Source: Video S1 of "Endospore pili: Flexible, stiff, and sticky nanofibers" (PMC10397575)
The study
The authors use bright-field video and optical tweezers to examine how the surface layers of Bacillus paranthracis (B. cereus group) spores affect their behaviour on glass and with one another. They compare wild-type spores with mutants lacking one or both kinds of endospore appendage (thin surface fibres called S-Ena and L-Ena), or lacking the exosporium, the loose outermost layer of the spore.

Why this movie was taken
It shows the exosporium-deficient mutant (exsY deletion, strain NVH 0075/95 background) in water on a glass coverslide. Spores were filmed for Brownian motion and also probed with a 1064 nm laser trap at high stiffness (about 1000 pN/µm) to test whether they can be trapped and moved. Single panel, grey-scale bright field, 60x water-immersion objective; no fluorescent marker. No clock or scale bar is visible in the frames supplied; frame interval and trap position are not given.

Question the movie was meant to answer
How do spores without an exosporium behave on the glass and towards each other, and how do they respond to the optical trap?

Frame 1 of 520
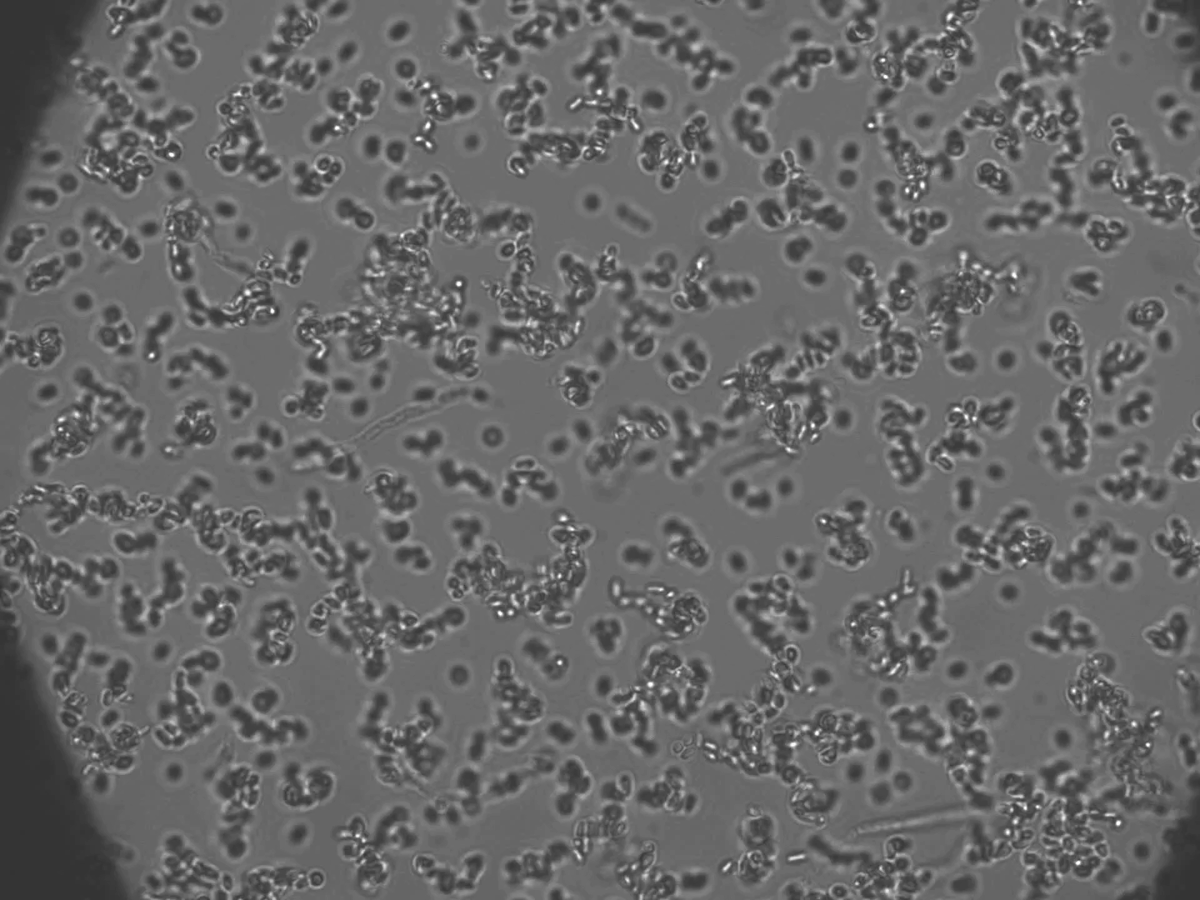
These are dormant Bacillus paranthracis spores, each a dehydrated, mineral-rich core wrapped in peptidoglycan cortex and protein coat. Wild-type spores also carry a loose outer exosporium with a hairy glycoprotein nap, plus Ena fibres. ExsY is the major structural protein of the exosporium. From other work on an exsY deletion in this strain, spores keep only residual exosporium fragments; they lose L-Enas, which are anchored to the exosporium, but keep S-Enas, which are anchored in the coat [PMC12628813]. These spores therefore probably meet water, glass and neighbours with exposed coat and S-Ena fibres, the latter too thin to see here. Spores have no metabolism-driven motility; only thermal kicks, flow or the laser should move them. Their dense cores refract light strongly, which gives contrast here and lets a trap pull on them. Whether a spore follows the trap tests how firmly it is held by glass or neighbours.

At the start, the spores are already heavily aggregated: most sit in short chains, branched clumps or packs of dozens, with scattered singles and open glass between them. Spores within clumps differ in focus, some dark and blurred, others sharp or bright, so the clumps are probably several spores deep. The faint long strands may be remnants of mother-cell chains. Contact suggests spore-to-spore adhesion, but one still frame cannot separate bonded from merely settled spores, nor show attachment to glass.

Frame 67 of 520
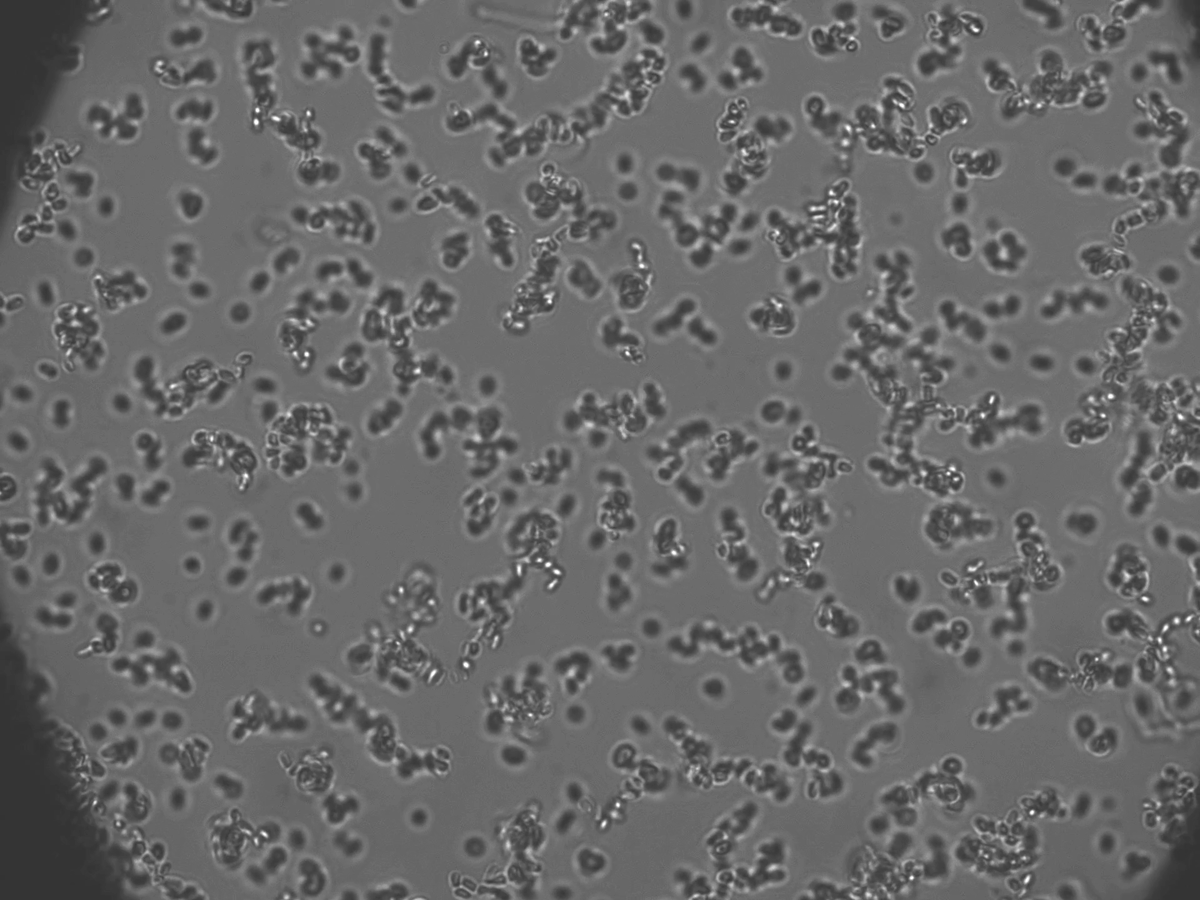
Most spores hold their places, but raised ones already move. Before the sweep and again after it, isolated singles on the glass keep their positions, whereas a free spore about a micrometre long should wander visibly in water within a second or so; many singles are therefore probably held, although the unknown frame interval keeps this provisional. The exceptions are bright, out-of-plane spores at the ends of clumps, which sway by a fraction of a spore length while their bases stay put. They behave as if tethered by one contact and jostled by thermal motion, so the water is free to move things that are not pinned.

In between, all spores streak in parallel while the illuminated edge stays fixed, so the slide was moved to a new area, which is similarly aggregated. Spores and clumps come to rest together and later shift as one pattern.

Towards the end, as the slide creeps forward again, one clump near mid-field changes shape while its neighbours do not. Its raised arm sinks out of sharp focus toward the layer below, and a bright spore on its underside turns and reaches outward. Thermal sway elsewhere is smaller and reversible, so a pull from the trap is the likeliest cause, though no beam is visible. The clump's spores stay joined as they turn.

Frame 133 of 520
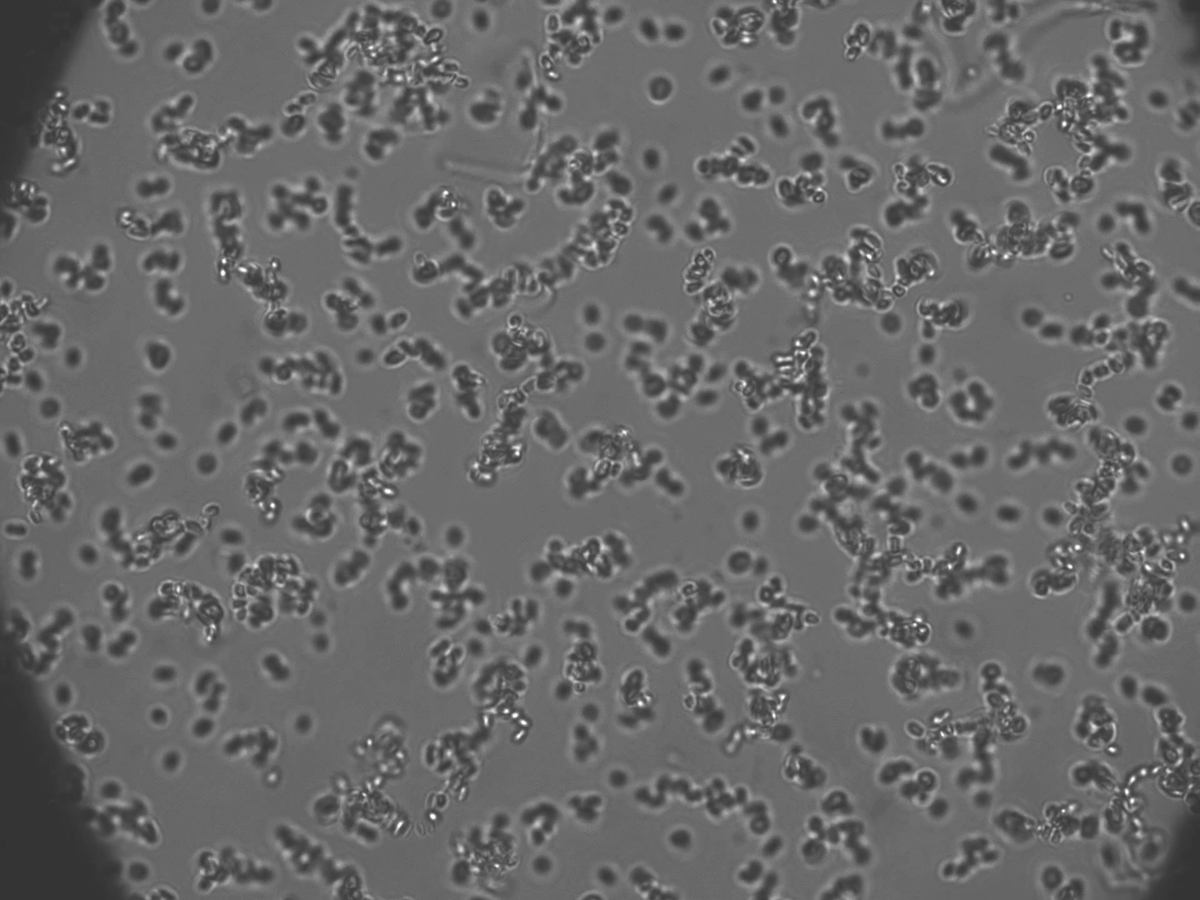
The trap is now reshaping clumps one after another, each as it reaches the same fixed point near mid-field. The slide creeps on at about a tenth of a spore length per frame, and away from that point spores and clumps keep a common pattern. At the point, the clump that had begun to turn flattens and draws together, then stops changing once past. Next, the bright raised tip of a small clump is turned and drawn out sideways, narrowing the gap to a V-shaped chain beside it. Finally a clump with a sharp, upward-reaching arm slides and folds, ending as a compact mass touching both of these neighbours. Thermal motion or flow would not pick out clumps at one place in the microscope's view, so a stationary laser pulling on refractile spores is the best explanation.

Spores move with their neighbours; none is plucked free. Spore-to-spore bonds therefore seem to outlast some of a clump's contacts with the glass, and raised spores yield first, probably because they have few contacts to break. The new shapes persist after the first clumps leave the trap, which suggests that rearranged spores re-bond where they are put, although it could also be that nothing pushes them back. Low-lying singles nearby do not respond.

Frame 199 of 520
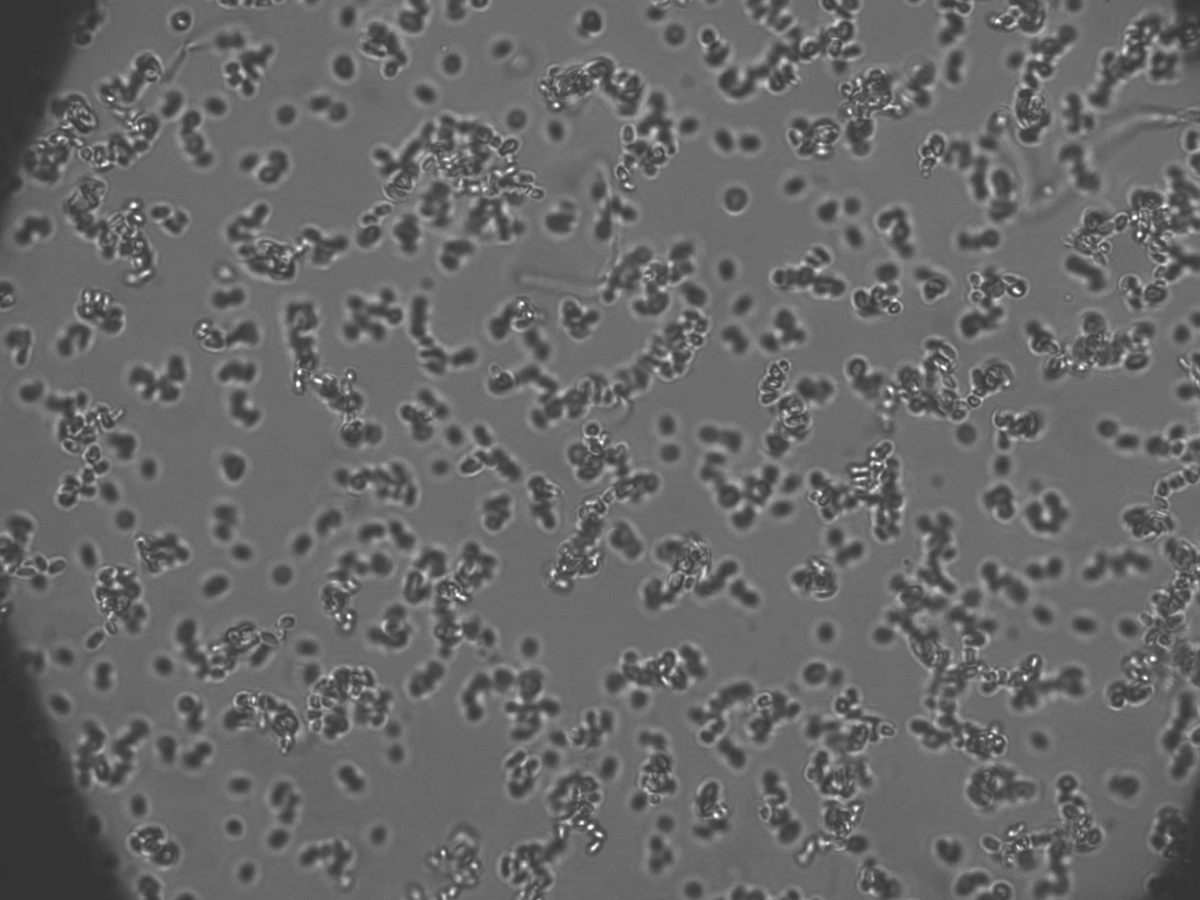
The trap again bends and lifts spores only where the slide brings them to its fixed point, and leaves everything else alone. The folded clump first stays compact and in contact with its two neighbours as it moves away, neither springing back nor drifting off, so the new contacts hold without the trap. Open glass then passes the point and nothing there changes.

About midway, the end of a short linked chain reaches the point: its last few spores swing down and the link behind them straightens. A little later a spore on the flank of the adjoining clump stands up and stretches toward the same point. Both groups keep their new arrangement after they have passed, and both stay joined, so the trap can pivot a spore about its contacts but does not break them.

Elsewhere, singles, chains, ring-like clumps and the faint strands travel as one pattern. No free spore lags behind or drifts across the open glass, as loose spores in the water would tend to. At this slow pace drag is weak, so transport alone is only a mild test of adhesion; the trap is the stronger one.

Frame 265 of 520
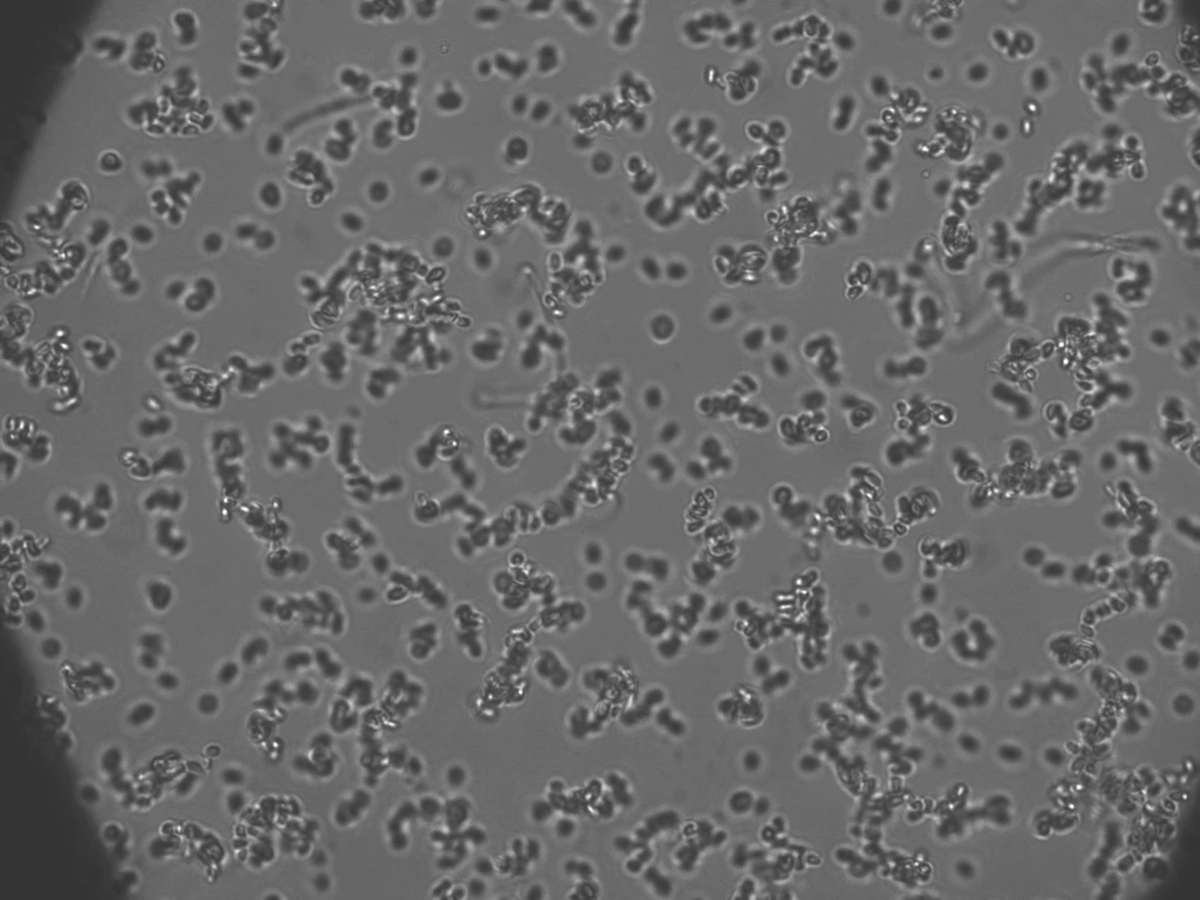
The trap catches a loosely held part of a long curved chain and packs it back into the chain. A blurred arm hanging out beside the chain, probably spores raised well above the glass, brightens and points toward the fixed mid-field point as it arrives. Within roughly ten frames the arm is gone and a sharp, ring-like spore, probably standing on end, sits in the chain where it had joined. It stays there for the rest of this stretch, so the trap altered the chain without taking a spore from it. As the thicker end of the chain passes the same point, spores along its lower edge also turn, again without leaving.

Away from that point, well-separated singles, chains and packs keep their spacing. A clump with upright, sharply focused spores keeps its form too, so even spores lifted off the surface are held by neighbours when nothing pulls on them.

The faint strands are less fixed: at least one slowly swings relative to the spores beside it. They are probably flexible debris anchored at one end, perhaps old cell envelopes, bent by thermal motion or gentle flow; single Ena fibres would be too thin to see this way. Their movement suggests that the water is free to move, making it more likely that adhesion holds the spores still.

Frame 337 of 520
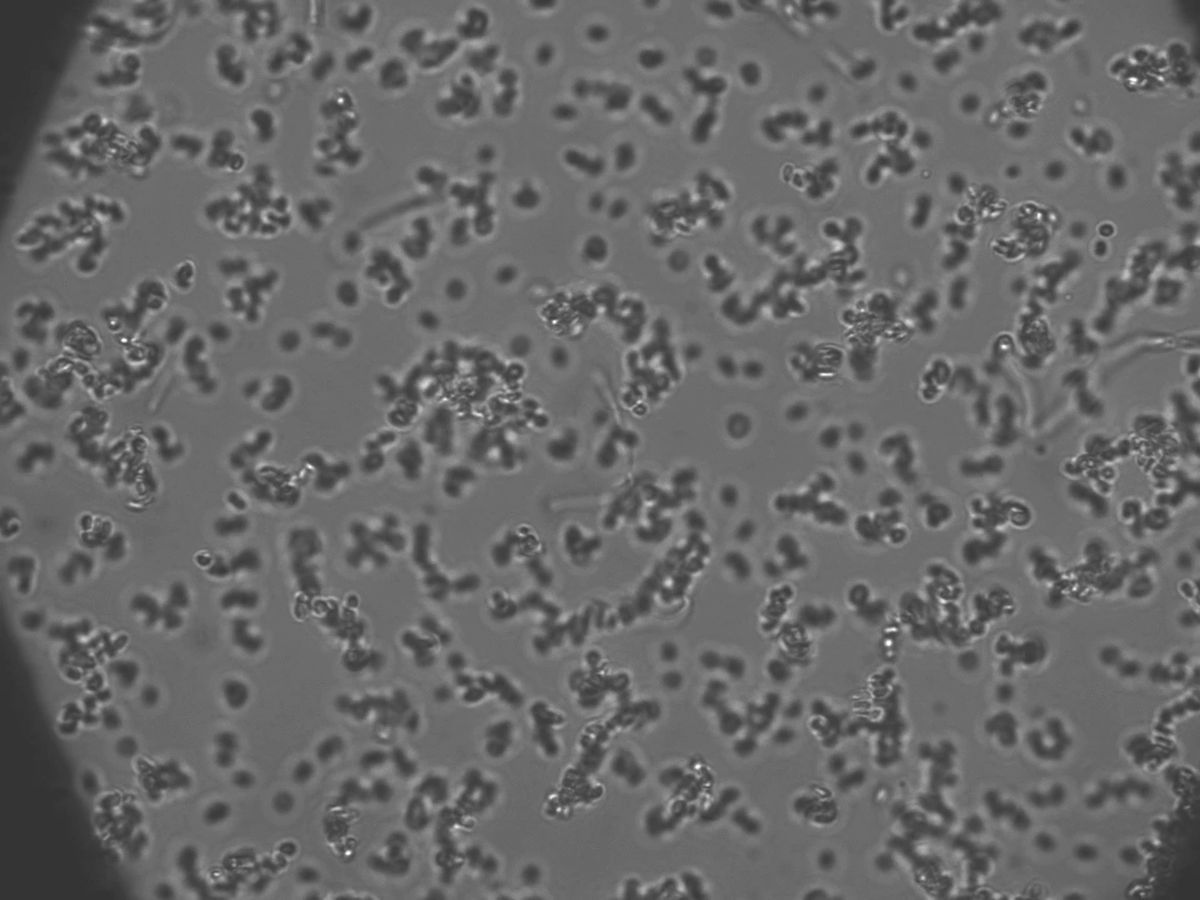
The trap turns spores inside a multilayered pack, and the pack keeps them. When the pack's centre reaches the fixed mid-field point, its blurred core abruptly resolves into sharp, bright spores; a ring-like one, probably on end, then shifts toward one edge and remains there after the pack has passed. The inner spores can therefore rotate and move by about a spore length while still bound. A thin strand touching the pack is next kinked and tugged at the same point, so the laser also pulls on this debris.

Elsewhere singles, chains and packs share the slide's slow travel, then rest together in the same pattern. A late change of focus, probably away from the glass, shows how far the aggregates rise. Low-lying singles darken, while a smudge beside the clump with upright spores resolves into a short bright row. It was probably there all along, out of focus, so spores are stacking on spores, and neighbour contacts alone may hold the upper ones.

One sharp pair near other strands, far from the trap, shifts by up to a spore length relative to a nearby single, partly back and forth and already before the focus change. It stays close by, so it is probably tethered at its base and swaying by thermal motion or drag. Raised spores with few contacts can thus pivot, while those on the glass stay still.

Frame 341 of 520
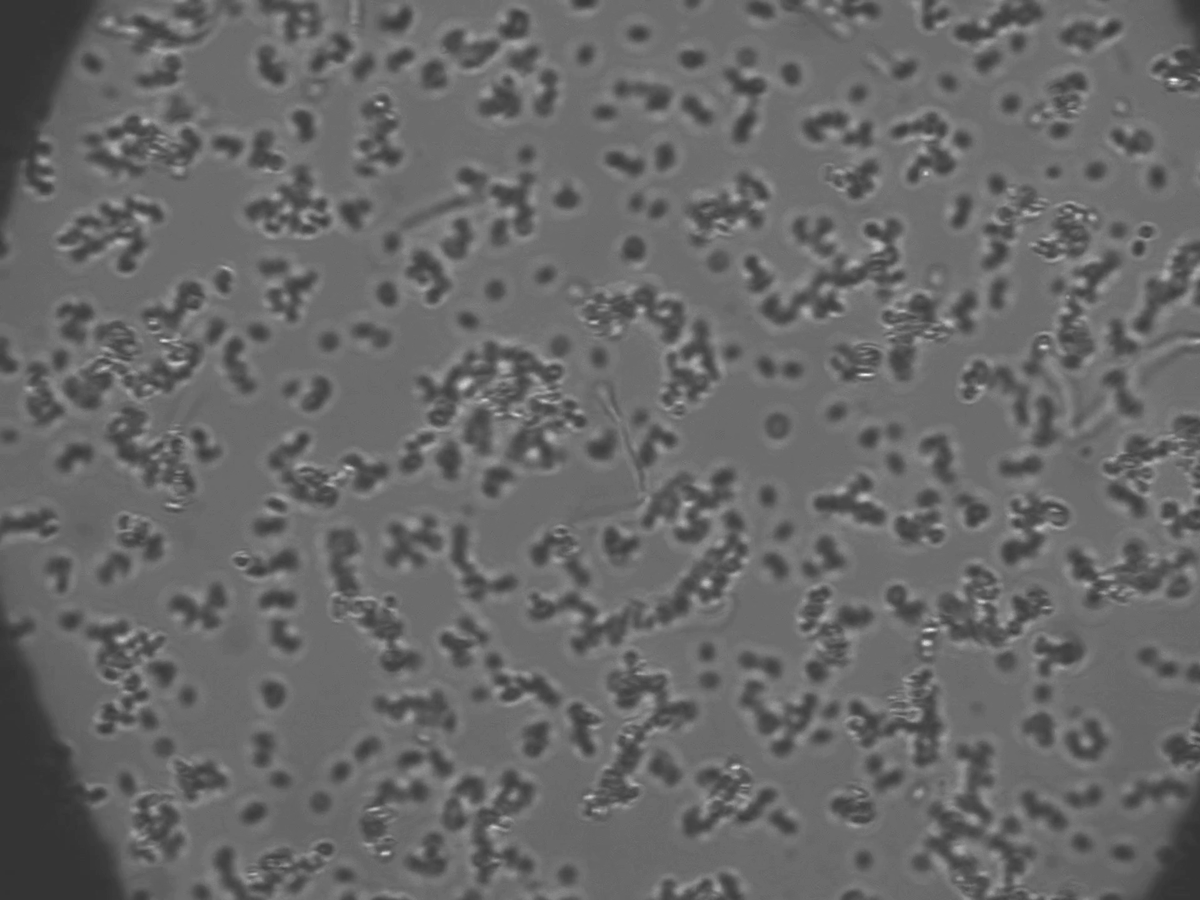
The spores stay gripped in place during another short, steady slide movement: singles, packs and the bright stacked row all travel by the same distance, nearly two spore lengths. The sharp pair keeps nearly its spacing and position among its neighbours, so if it is tethered it pivots very little here. The sideways streaking of the upright spores is motion smear, not shaking.

The exception is one thin strand beside the central pack. Its upper end nearly keeps its place in the microscope's view while the glass and spores move past, and the strand comes out longer and sharper. It is therefore flexible and weakly held. Water drag could pull it back, but the strand runs across the same mid-field point where spores were turned, so the trap is probably holding it. No spore around it is dragged along, which again suggests that low-lying spores adhere to glass and neighbours more firmly than this debris does.

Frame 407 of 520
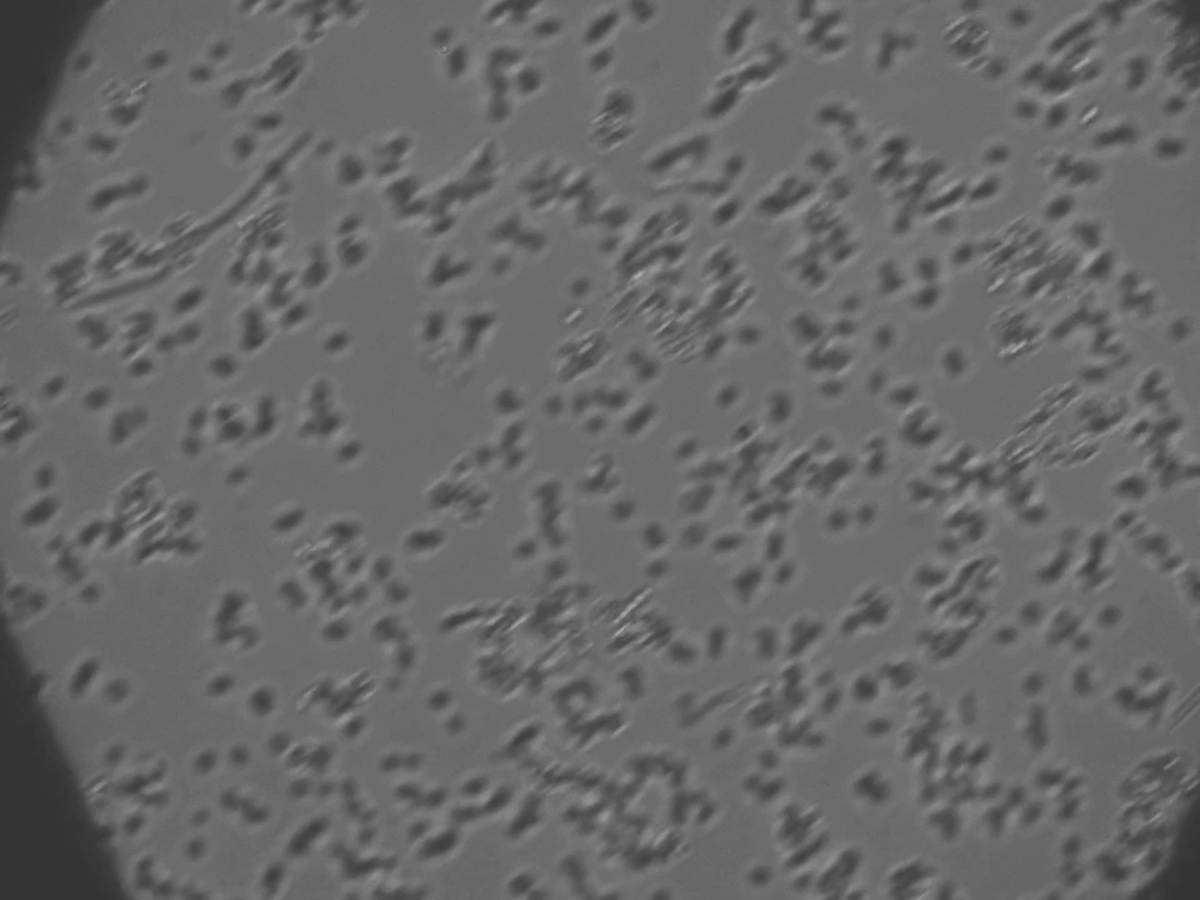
The trap pulls harder as the slide moves faster, and loosely attached spores begin to shift. The strand is drawn out straight toward the fixed mid-field point, then slips free and trails off with its pack, shorter and fainter, its lower end still attached. The end spore of a short chain is next swung round to stand on end and keeps that pose. Then two spores lying beside a pack are drawn off by about a spore length, gathered at the point, and left lying end to end against the pack. They have changed places on the glass, so their hold was weak enough for the trap to break, yet they stay together and end up back in contact.

Other spores resist. A large pack is disturbed as it crosses the point but carries on without visibly losing a spore, and two neighbouring low-lying spores pass over it without moving. At this speed each has only a frame or two in the trap, so this shows brief resistance, not a measured strength. Away from the point, singles, forked chains and packs cross the field with their spacing unchanged, first sideways and then obliquely; streaks along the direction of travel are smear.

The incoming area is similarly aggregated, with ring-like packs and a much longer, thicker filament, probably an old mother-cell envelope or chain. Clumping thus spans several fields, which makes it likely to be a general property of this preparation, although drying or settling could contribute.

